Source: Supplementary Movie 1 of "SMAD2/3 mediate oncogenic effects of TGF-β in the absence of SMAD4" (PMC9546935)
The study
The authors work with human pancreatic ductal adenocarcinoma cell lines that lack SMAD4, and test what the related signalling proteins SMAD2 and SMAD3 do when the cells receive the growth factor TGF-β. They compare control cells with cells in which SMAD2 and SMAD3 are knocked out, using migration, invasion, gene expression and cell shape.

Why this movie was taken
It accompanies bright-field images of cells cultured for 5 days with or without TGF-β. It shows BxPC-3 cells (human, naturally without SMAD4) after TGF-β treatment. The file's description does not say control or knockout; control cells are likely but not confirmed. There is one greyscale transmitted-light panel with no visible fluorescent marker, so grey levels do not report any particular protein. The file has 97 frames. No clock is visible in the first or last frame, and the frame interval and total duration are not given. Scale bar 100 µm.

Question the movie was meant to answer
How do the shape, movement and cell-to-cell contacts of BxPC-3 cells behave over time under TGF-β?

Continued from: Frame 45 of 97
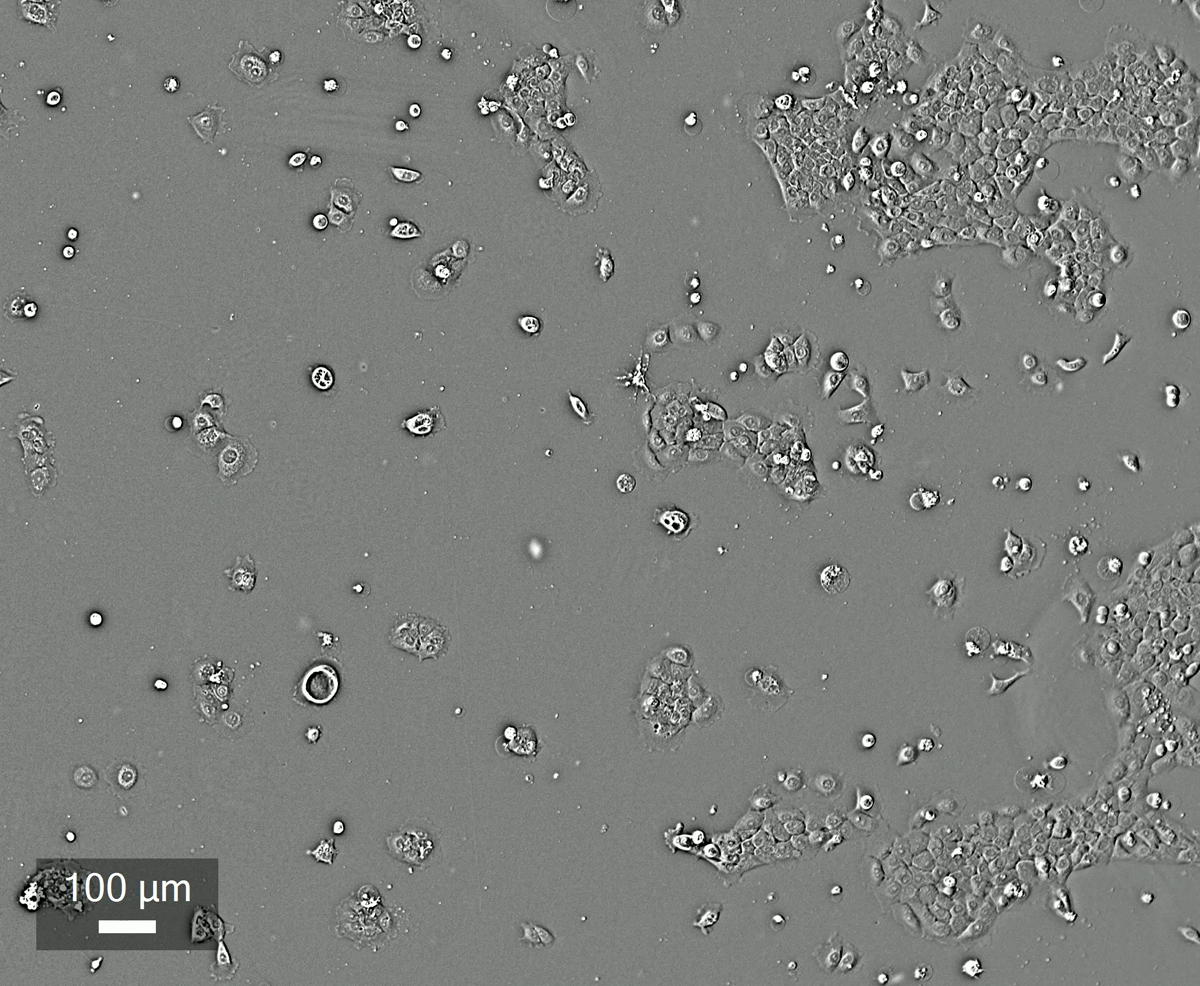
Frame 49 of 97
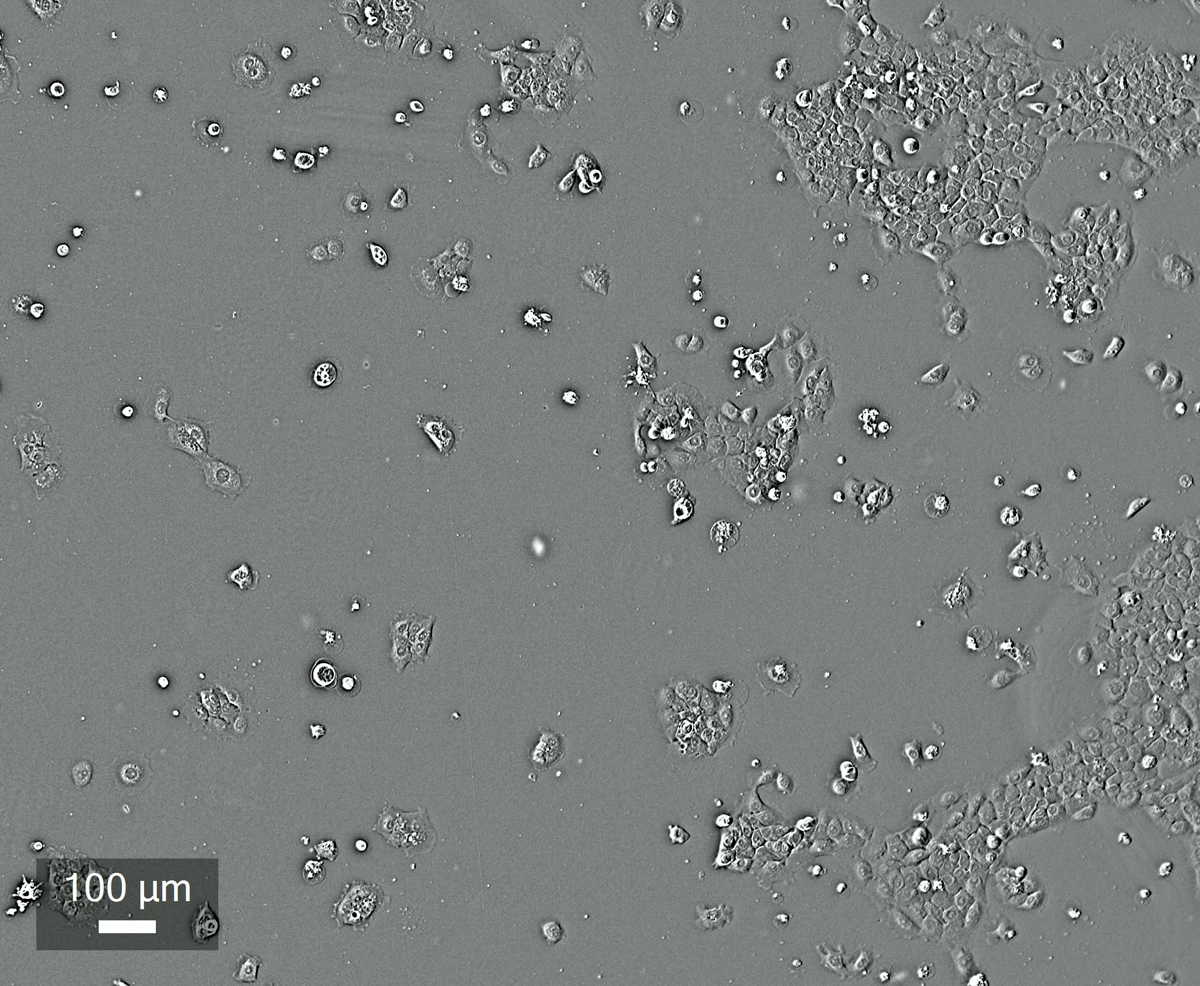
The shed BxPC-3 cells are rejoining sheets, so at least some of the detachment I called partial scattering is reversible. The loose arc beside the central island drew into a cluster, met the neighbouring rosette by mid-interval, and both now form a curved chain touching the island's nearer lobe. Cells can therefore crawl apart and still bind neighbours on contact, so their adhesion machinery probably stays functional. The smaller lower island retracted its tail and bridged to the lower-right sheet late in the interval.

The upper-right sheet, by contrast, is reopening beside its new seam. Two flat cells there rounded up by mid-interval and left a small bare gap between the spindle-shaped seam cells and the packed mosaic. They could be dying, loosening or entering mitosis; young seam junctions may be too weak to hold the space closed. The sheet's straight edge also gave way to a slanted, ruffled margin, and its hanging rosette now holds on by a thin neck.

The lower part of the upper-left island broke off early as a flat rosette, then contracted into a refractile clump, perhaps through weakening attachment or death. Net behaviour remains cohesive turnover; TGF-β's role is unresolved.

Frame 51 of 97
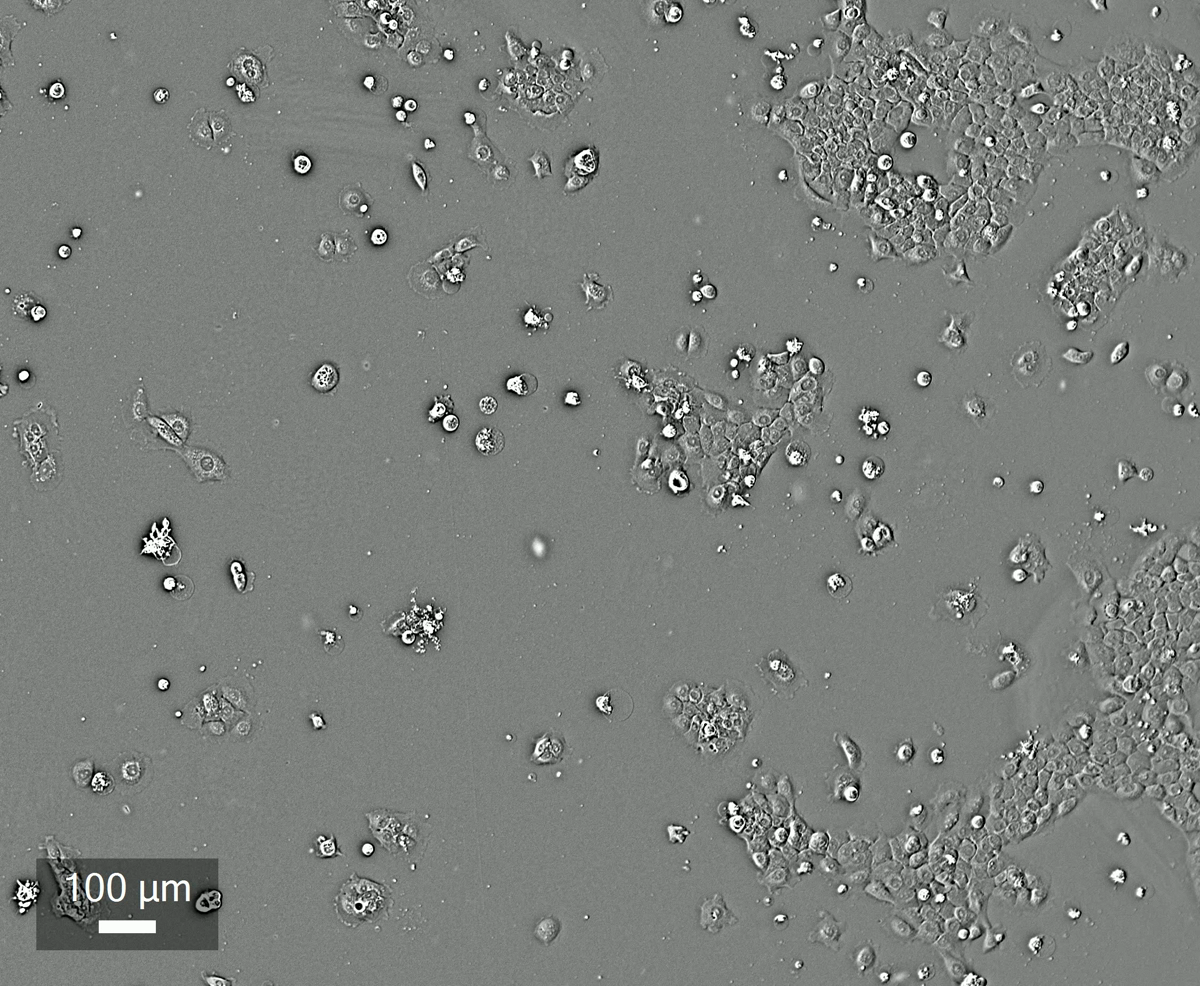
The BxPC-3 sheets are losing contacts at narrow necks and at a weak seam, while their broad contacts persist. The rosette hanging from the upper-right sheet broke free early in the interval, opening the bay it had enclosed, then moved away as an intact packed cluster. Junctions inside the rosette therefore probably outlasted the few cells in the neck, which sheet and rosette may have pulled from both sides. Separately, the gap inside the sheet, beside the recently fused seam, widened to a bare hole of nearly 2,000 µm² with a refractile cell in it, so cells around it are retracting or leaving. The edge cell reaching toward the detached pair also failed to hold its link. By contrast, the lower bridge widened into continuous sheet, and the curved chain became a fuller lobe of the central island.

Cell loss is rapid in small groups. A flat patch of a few cells turned partly refractile, then became a blebbed, fragmenting clump, consistent with apoptosis; some lone cells carry large clear membrane balloons, perhaps from failing cortical or osmotic control. Elsewhere, a rounded cell became a flat doublet with a straight shared border, consistent with division. Detachment here is mainly collective, and TGF-β's part remains untested.

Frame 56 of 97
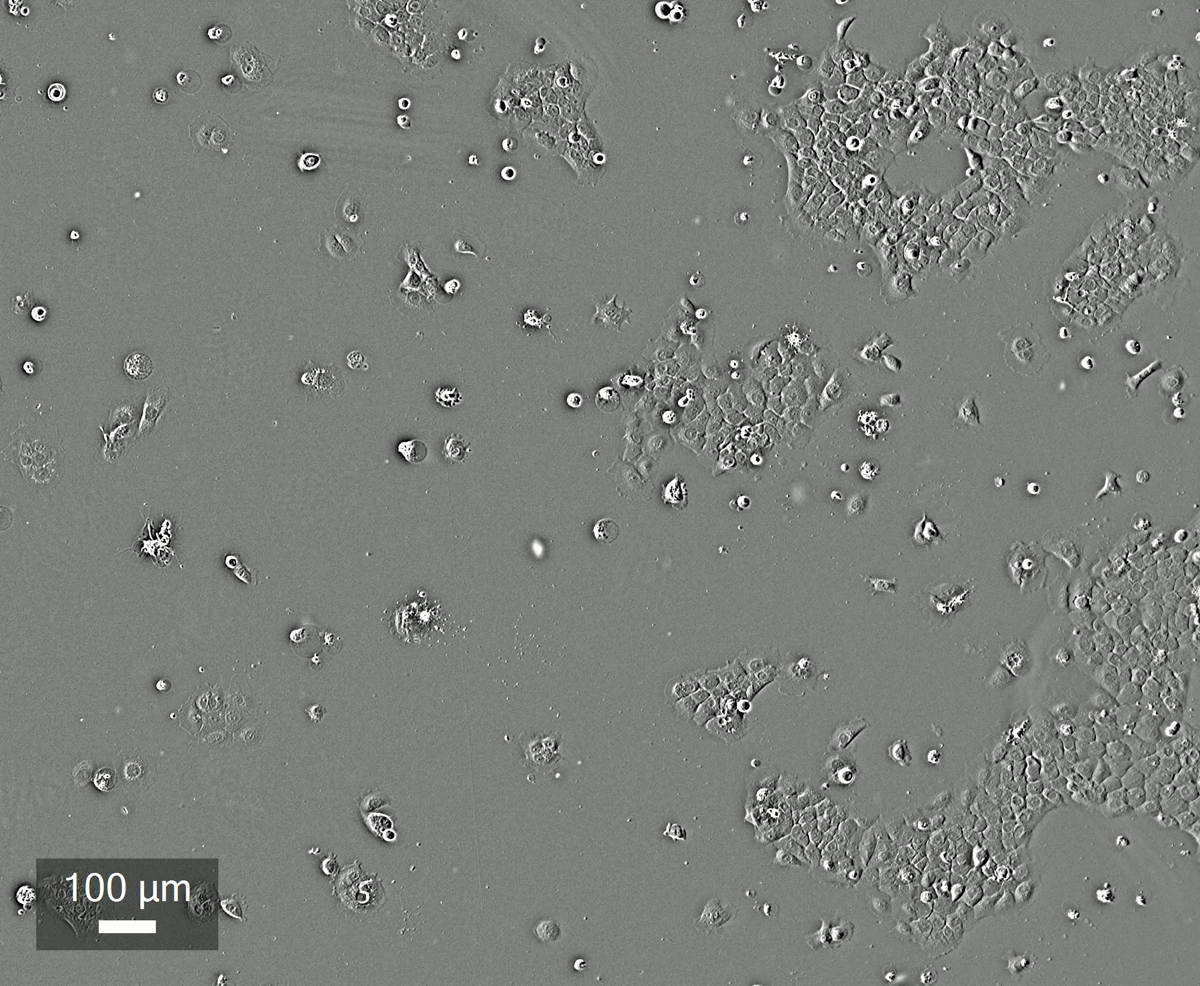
The BxPC-3 islands are flattening and absorbing nearby cells at their outer edges, while a hole widens inside the largest sheet. The ragged central island filled the clefts between its lobes to become a broad polygonal sheet. Cells above it, including an apparent doublet, lined up by mid-interval and joined it as a pointed arm. Near the top, a refractile pair spread out, crawled to the upper-left island and became its tail late in the interval. Probably lamellipodial traction flattens the cells while new junctions lock neighbours together; a slight focus change could exaggerate the flattening.

In the upper-right sheet, the hole beside the fused seam grew from about 1,900 to 5,300 µm² and its margin smoothed into an oval, as expected if the surrounding cells pull outward and tension runs along the rim. It lies within the sheet and is distinct from the bay that opened when the rosette left. The rosette above the lower sheet remodelled into a wedge without breaking up, supporting strong internal junctions.

Loss continues: a refractile cell left the central island's lower edge. Rounding is not always death, however, since one lone rounded cell re-spread. None of this isolates TGF-β's effect.

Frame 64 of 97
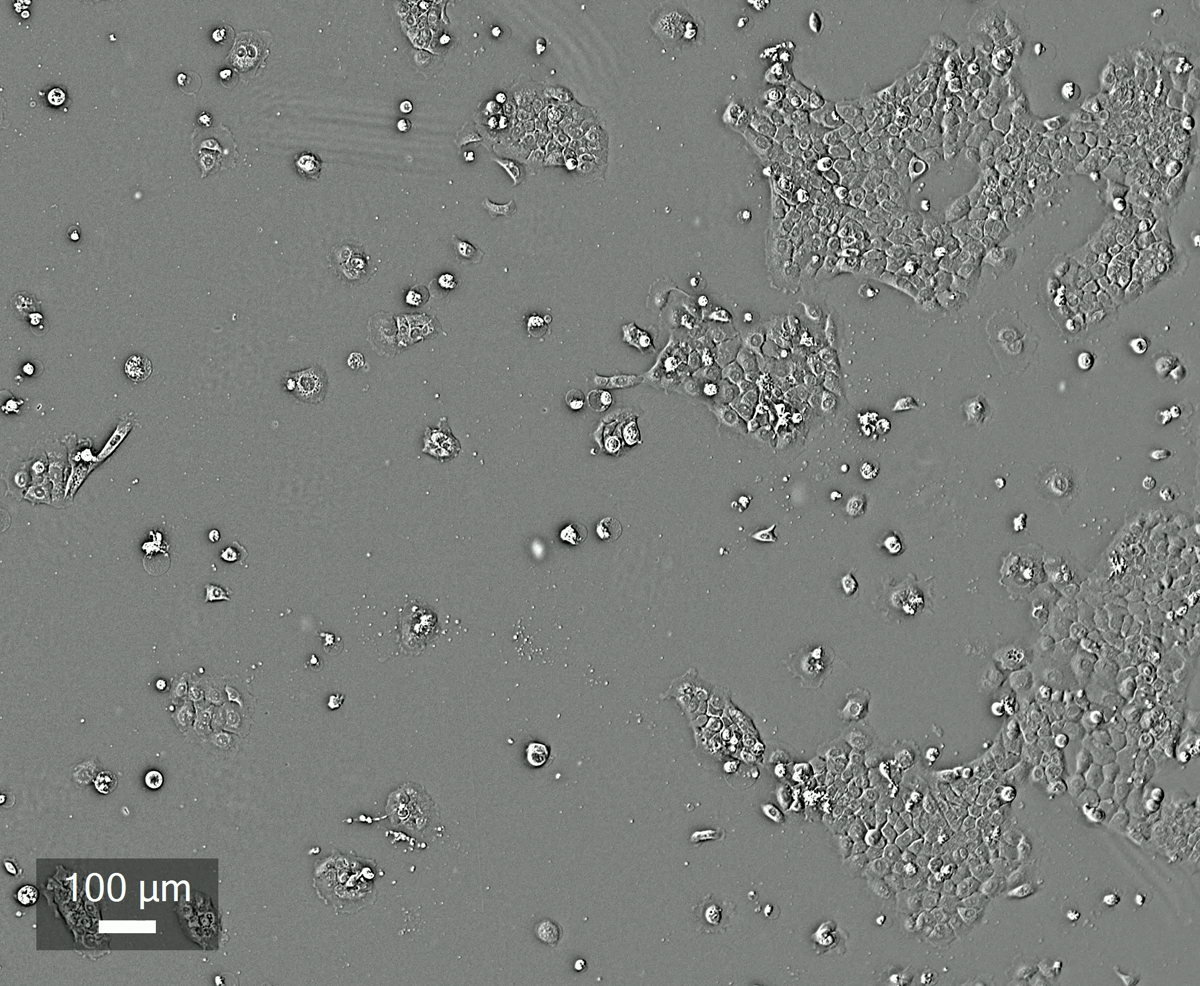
The BxPC-3 sheet at upper right is closing its internal hole. The hole stayed near 5,000 to 6,000 µm² until about frame 59, then shrank to under half that size. Broad, flat cells advanced into it mainly from the seam side, and its centre moved toward the opposite side, which favours inward crawling over an evenly contracting actin cable; both could act, and shifting of the whole sheet may contribute. The neighbouring wedge, earlier shed as a rosette, has regained contact with this sheet, so even its collective detachment was reversible. The wedge above the lower sheet also reshaped, swung around and ended up touching that sheet.

Junctions fail elsewhere. The central island's lower arm separated by mid-interval and drew into a compact, refractile cluster, while a stellate lone cell joined its upper margin and an elongated cell extended from its side. The upper-left island released crescent-shaped cells, and the lower sheet's connection narrowed again. At the far left, scattered cells gathered into a group with long spindles, so elongation can coexist with cell contact. TGF-β's contribution remains untested.

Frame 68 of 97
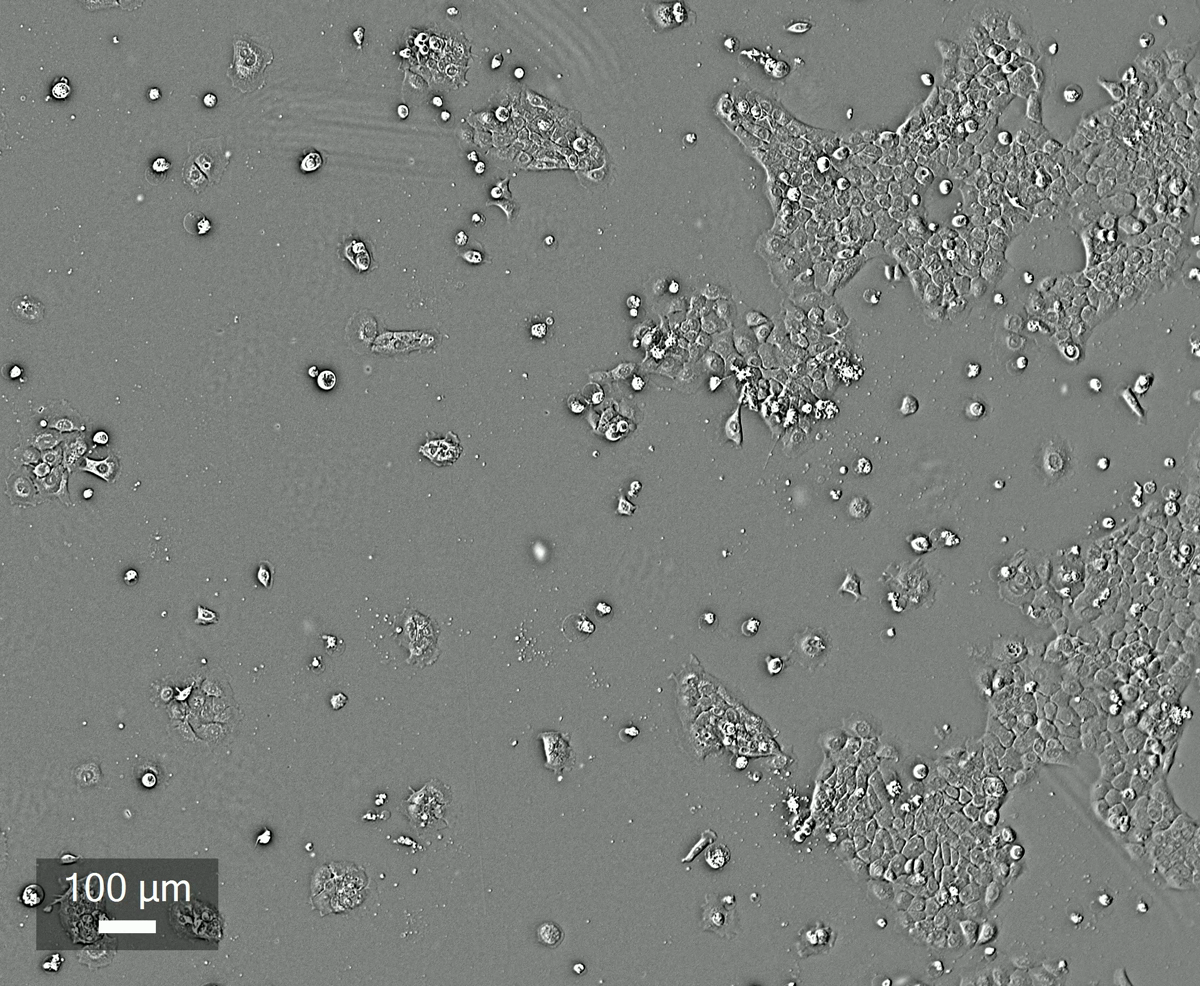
The BxPC-3 sheets are sealing gaps while remodelling their links. At upper right, the internal hole shrank from about 2,700 to roughly 500 µm², leaving a small remnant ringed by rounded cells in an otherwise polygonal mosaic. The returned wedge broadened its contact into a thick lobe, so that re-adhesion was more than a brief touch, and a second open bay now lies between lobe and sheet, with its mouth narrowing. Junctions probably spread from first contacts while crowding and crawling bring more cells together. The sheet's lower tip has also come up against the central island, though I cannot tell whether they have joined.

At lower right, the notch between the lower sheet and its neighbour's trailing arm deepened, probably because the two cell masses pull apart. The lower sheet's side drew into a straighter edge, and the wedge beside it now appears separated by a narrow gap.

At the far left, the long spindles persisted at first, then shortened late as the group became a rosette with a few pointed cells. There, elongation was reversible and is not evidence of a lasting mesenchymal state. Refractile material increased along the central island's lower margin, possibly dying or loosely attached cells. TGF-β's contribution remains untested.

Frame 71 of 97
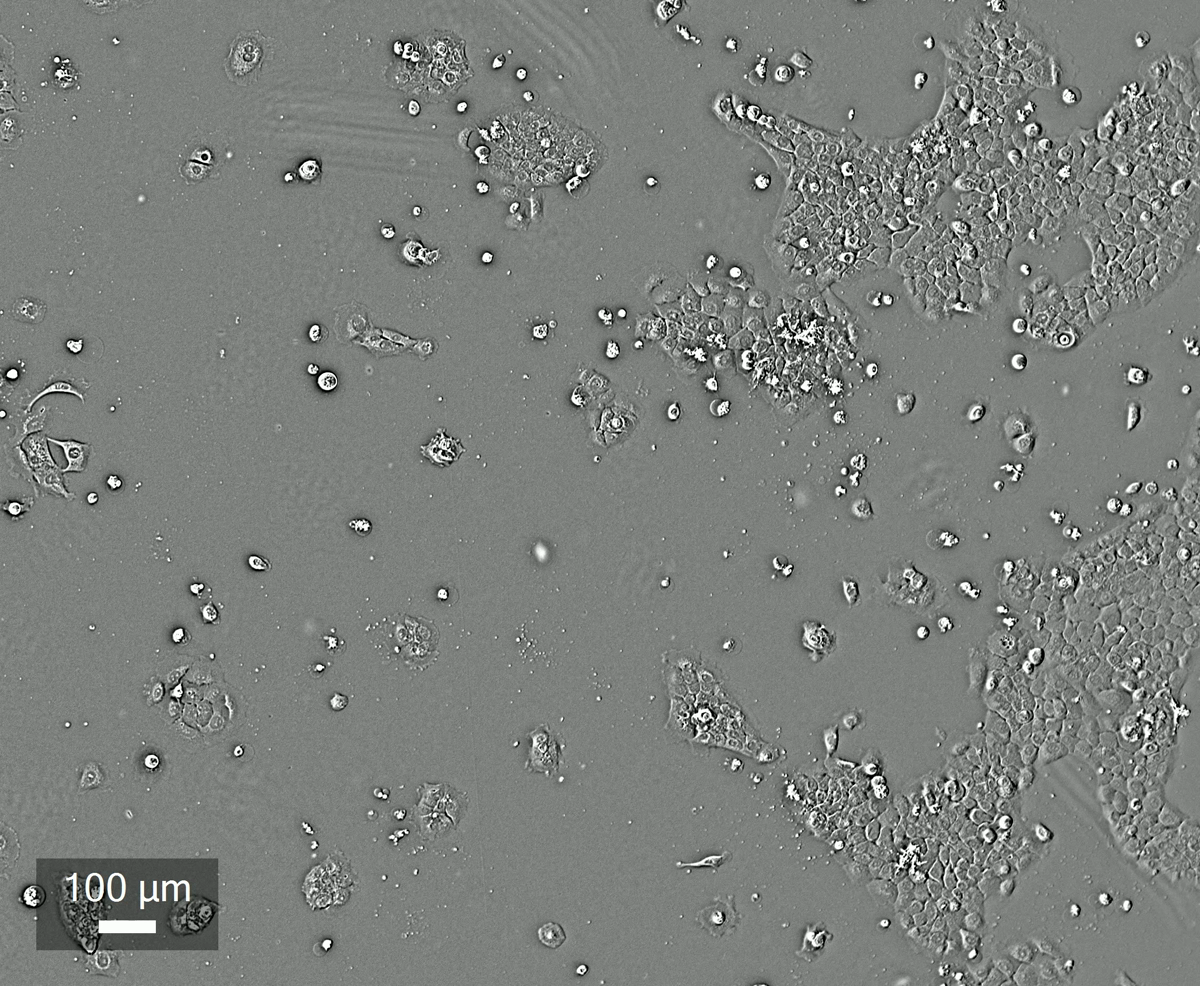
The BxPC-3 population is adding cells by division while its sheets keep linking up. A flat lone cell between the right-hand sheets rounded up, became a close doublet one frame later and then re-spread as a flattened pair, the clearest mitosis so far and evidence that proliferation continues under TGF-β. The upper-right sheet's tip now appears to bridge to the central island through pointed cells, so the contact I left unsettled has probably become adhesion. The refractile material along that island's lower margin now lies over its middle; probably dying cells or debris carried across living ones, because the mosaic beneath remains packed.

Within the upper-right sheet, the internal hole has shrunk to a barely resolved patch. The separate bay beside the returned wedge is about half its earlier size, and cells have spread across its mouth to enclose it, so that re-adhesion is trapping bare substrate between the two margins.

At the far left, the rosette stretched into a strip, then spread into crescent and arched cells, renewing the elongation that had reversed. The lower sheet's upper edge notched inward beside rounded cells. These shapes still fluctuate, and TGF-β's contribution remains untested.

